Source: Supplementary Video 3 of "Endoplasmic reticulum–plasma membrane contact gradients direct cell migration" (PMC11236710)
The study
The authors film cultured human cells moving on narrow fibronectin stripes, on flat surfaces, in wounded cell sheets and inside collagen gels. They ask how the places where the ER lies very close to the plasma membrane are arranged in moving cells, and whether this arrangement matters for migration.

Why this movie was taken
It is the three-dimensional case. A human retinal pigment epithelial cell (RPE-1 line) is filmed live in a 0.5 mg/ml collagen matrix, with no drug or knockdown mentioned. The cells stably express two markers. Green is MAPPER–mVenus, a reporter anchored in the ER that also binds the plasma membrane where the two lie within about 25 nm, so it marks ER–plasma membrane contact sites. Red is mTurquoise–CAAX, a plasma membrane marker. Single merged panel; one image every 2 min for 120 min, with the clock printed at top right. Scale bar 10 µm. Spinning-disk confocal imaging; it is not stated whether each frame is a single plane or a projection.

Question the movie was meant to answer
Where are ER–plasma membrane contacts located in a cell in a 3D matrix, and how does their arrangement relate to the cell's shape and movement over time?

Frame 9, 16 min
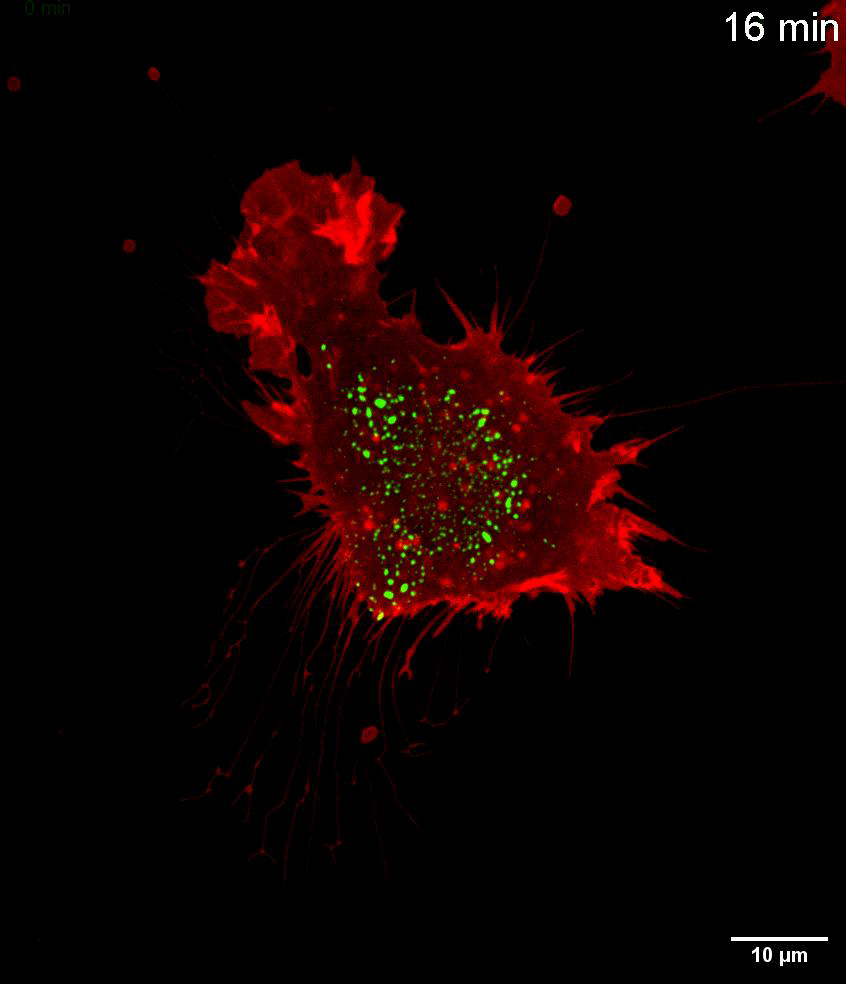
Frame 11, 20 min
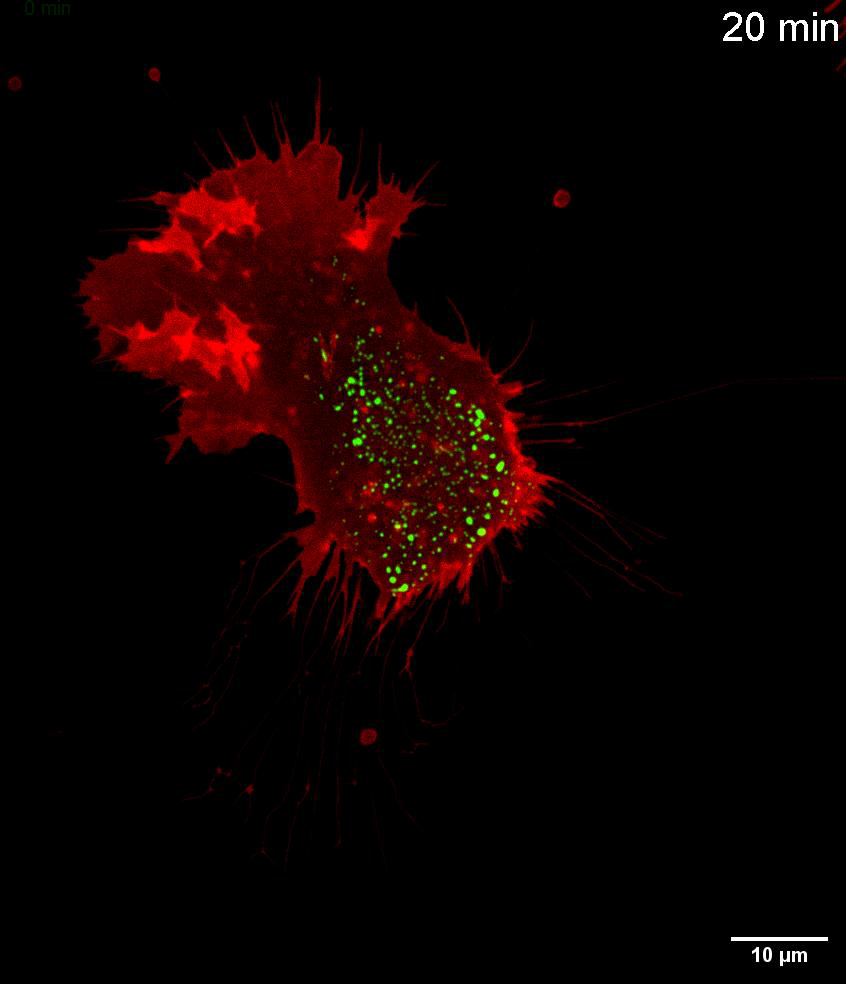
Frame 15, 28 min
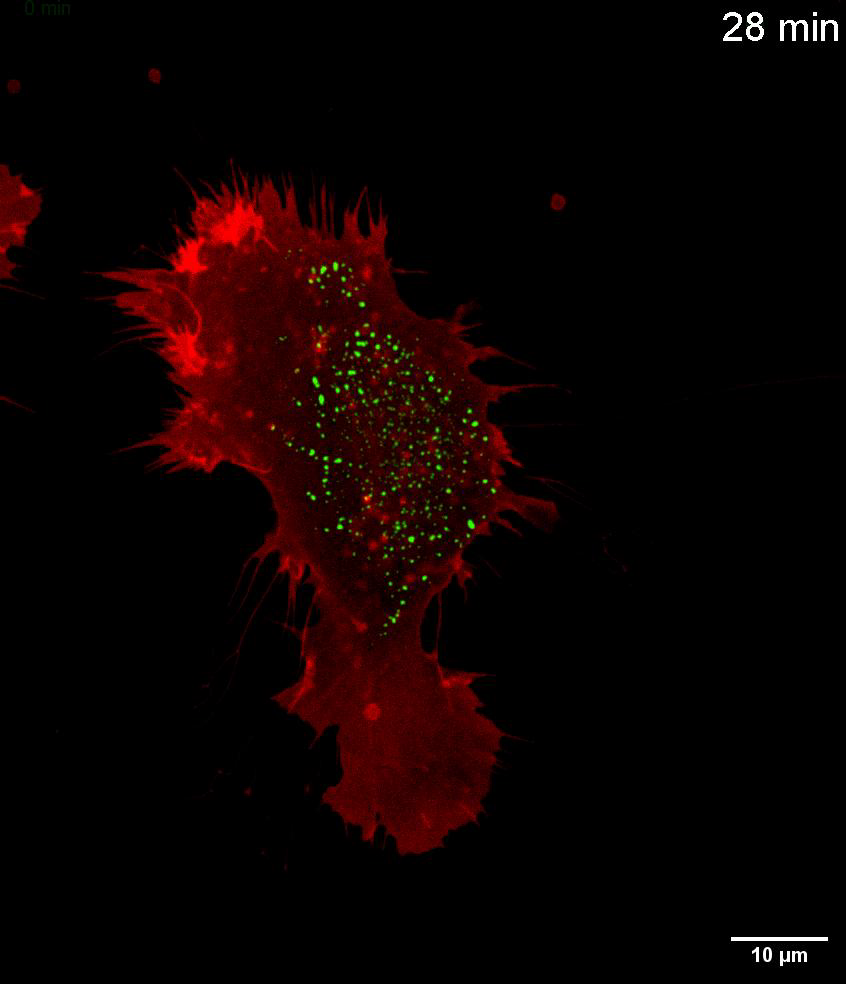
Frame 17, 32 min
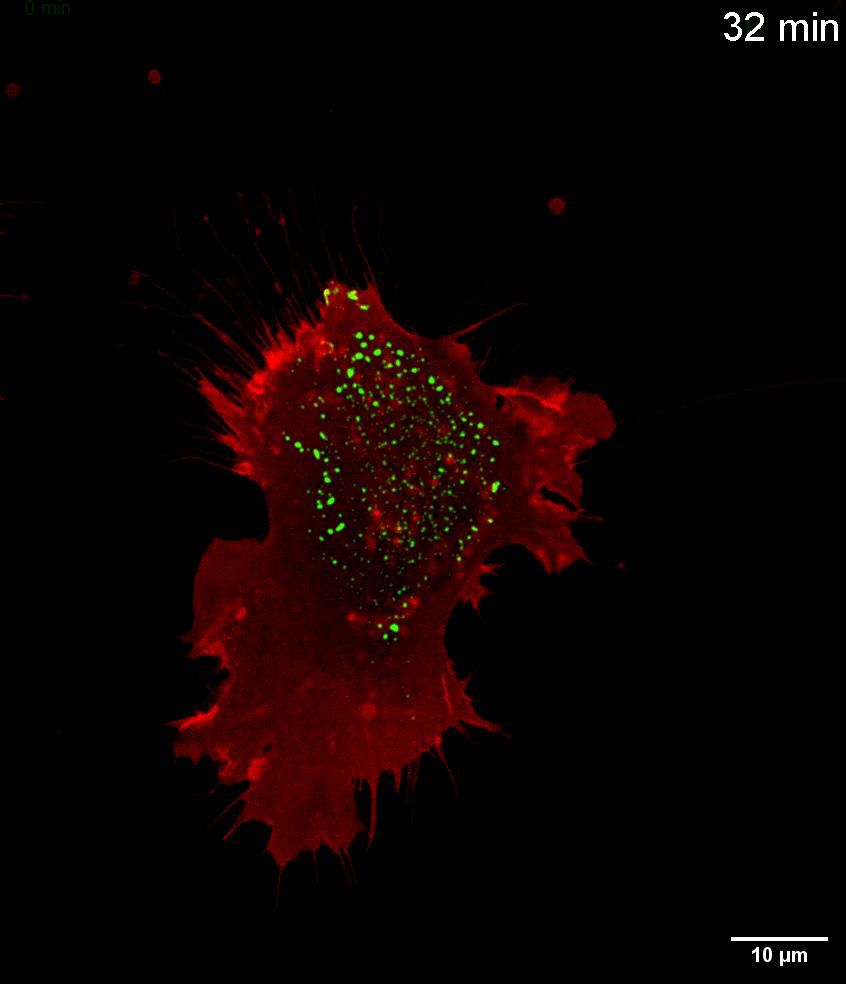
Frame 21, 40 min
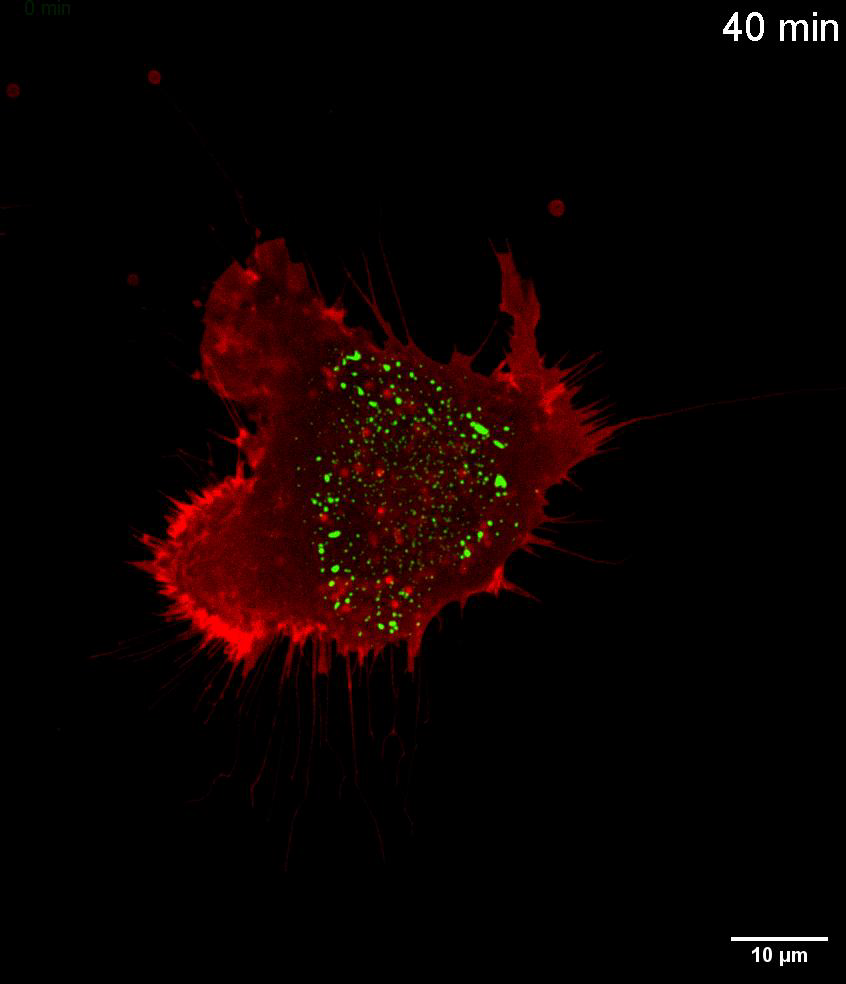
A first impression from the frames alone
Dominant protrusion alternates between two opposite poles like a noisy oscillator. Seen: the largest sheet is upper near 20 min, lower near 30, upper near 46, lower near 64, upper near 84, lower near 102 and upper near 116. From about 30 min the same pole returns roughly every 32-38 min, while the body makes little net progress. Flank protrusions stay narrower and shorter-lived. Random exploration would not need to alternate so regularly between two poles. Known: excitable protrusion with delayed inhibition, and mutual inhibition between poles, can give such switching in other cells. Inference: this cell may be a polarity oscillator that cannot stabilise a rear. About three cycles in one cell is weak evidence for true periodicity.

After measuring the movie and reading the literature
Cell protrusion alternates between two ends
One human cell in a collagen gel, instead of choosing a front, pushed out a broad sheet at one end, pulled it in while a sheet grew at the other end, and repeated this swap about every 34 minutes, for about three cycles, while its body barely travelled.

This is one cell, about three cycles, with no signalling, force or collagen marker; the cause cannot be tested here and no second 3D cell is available.

The cell does what the reader saw. After a disorderly first quarter hour, in which the dominant direction swings from bottom through right to top, one broad sheet at a time fills the upper or lower end. All 6 of 6 later pole changes alternate, 14-18 min apart. Autocorrelation is -0.77 at 16 min and +0.58 at 34 min, whether measured from a fixed point or from the body, with or without the start, and at four thresholds. Sharp edges, lasting fibres and still debris argue against focus or drift.

Random choice of pole with regular timing matches in 0.8% of simulations, alternation with irregular timing in 0.13%. These nulls were built after seeing the data, and a spectral test against red noise was not significant (p=0.12). A clock is not established.

The ends are coupled: areas anticorrelate at zero lag (-0.82) while total projected area varies by 8%. In 4 of 6 handovers the old sheet falls first, in 2 of 6 the new one rises first. This suggests competition for membrane, tension or GTPase; which is inference. The left flank joins several switches, so it is no pure jump.

The cell reuses its ground. In 5 of 6 cases, 65-77% of a sheet outside the body lies on the previous sheet's mask, beyond any rotated control; in one case 34%, within controls. Adhesive or fibre memory may fix the axis, but does not by itself explain turn-taking.

ER-PM contacts are larger on the retracting end, as the source's gradient predicts, in the later two-thirds (r=0.78, 0.88) but not the first (0.03). Eight minutes before a switch their asymmetry has the right sign in 4 of 7 cases, so they do not predict it.

No other movie repeats the pattern (0 of 4), though none tests it fairly. The paper uses this movie only for a gradient; its figure has one still and an average, its reviewer reply the first frame and 'less persistent' movement.

The kind is known: antiphase lamellipodia in melanoma, RPE1 cells oscillating on lines, cytoplasts reversing every 36 min in 3D, seesaw arms. What is left is a clean unreported example in one untreated RPE-1 cell in collagen. It deserves a count over many cells.

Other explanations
1) Adhesive tracks or collagen fibres fix WHERE (about 60% as a contributor, 20% as the whole cause). For: retraction fibres persist at both poles; outside the body core, 65-77% of a later sheet lies on the previous same-pole mask in 5 of 6 cases, more than any of 11 rotations of that mask. Against: 1 of 6 (34 to 66 min) is only 34%, beaten by 3 of 11 rotations; tracks at both ends coexist, so do not by themselves set turn-taking. Collagen not imaged.
2) Memoryless exploration with persistent sheets (about 8%). Against: at most 0.8% of simulations match. For: only 7 extremes, post-hoc nulls, spectral p=0.12.
3) ER-PM contact build-up as the delayed inhibitor (about 5%). For: contact-size asymmetry cycles, r=0.84 at 8 min behind the protrusion vector, 0.70 after removing the membrane-channel asymmetry. Against: it also follows retraction at zero lag (r=0.71, falling to 0.49 after that correction), as the source's gradient predicts; r is 0.03 in the first third, 0.78 and 0.88 later. If contacts led, larger ones should face away from the new pole 8 min before a switch: right sign in 4 of 7, chance level. At the switch 5 of 7, one of these near zero. Membrane intensity cycles similarly (r=0.88).
4) Focus or drift artefact (under 5%). Against: edges stay sharp, fibres remain, debris nearly still. Projected area only; z extent unknown.
5) Photodamage or weak adhesion (about 7%): no control; later sheets are larger, not smaller.

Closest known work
Nearest opened: PMC5436877, reporting Park et al. 2017: melanoma lamellipodia at opposite ends oscillate in antiphase, one protruding as the other retracts; relaxation-oscillator model. Same phenotype; differs in cell and grooved posts.
PMC8257581 (opened): MDCK and Caco2 oscillate on 1D fibronectin by footprint; a subset of RPE1 cells also oscillates, amplitude constant, origin left open. Same line; differs in whole-cell travel on imposed lines.
PMC9395190 (opened): 3T3 cytoplasts in 3D matrix reverse about every 36 min. Differs: cytoplasts, longer full cycle.
PMC12757058 (opened): seesaw oscillation of competing arms in HUVEC on networks.
PMC13738475 (opened, abstract only): about 30-min collective force oscillations in collagen.
PMC10014943, PMC13279283: search results only.
Zyxin-depleted cells oscillating in 3D: recalled, not found.
Left as new: this example in one untreated RPE-1 cell in collagen, body near-stationary, no imposed track.

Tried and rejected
Spectral test against AR(1): not significant (p=0.12). Consistent leader at handover: none (fall first 4 of 6). Contacts predicting the switch: 4 of 7, rejected as shown. Contact-count asymmetry: depends on threshold, not used. Inert flanks: true of the right, not the left. Purely random reuse of ground: rejected in 5 of 6 sheets, not in 1; rotations are not independent, so this is descriptive. Scan of Videos 1 and 6: 0 and 1 sign changes of centroid velocity; it detects the known Video 6 reversal, but edge speeds fail once the cell leaves the frame.

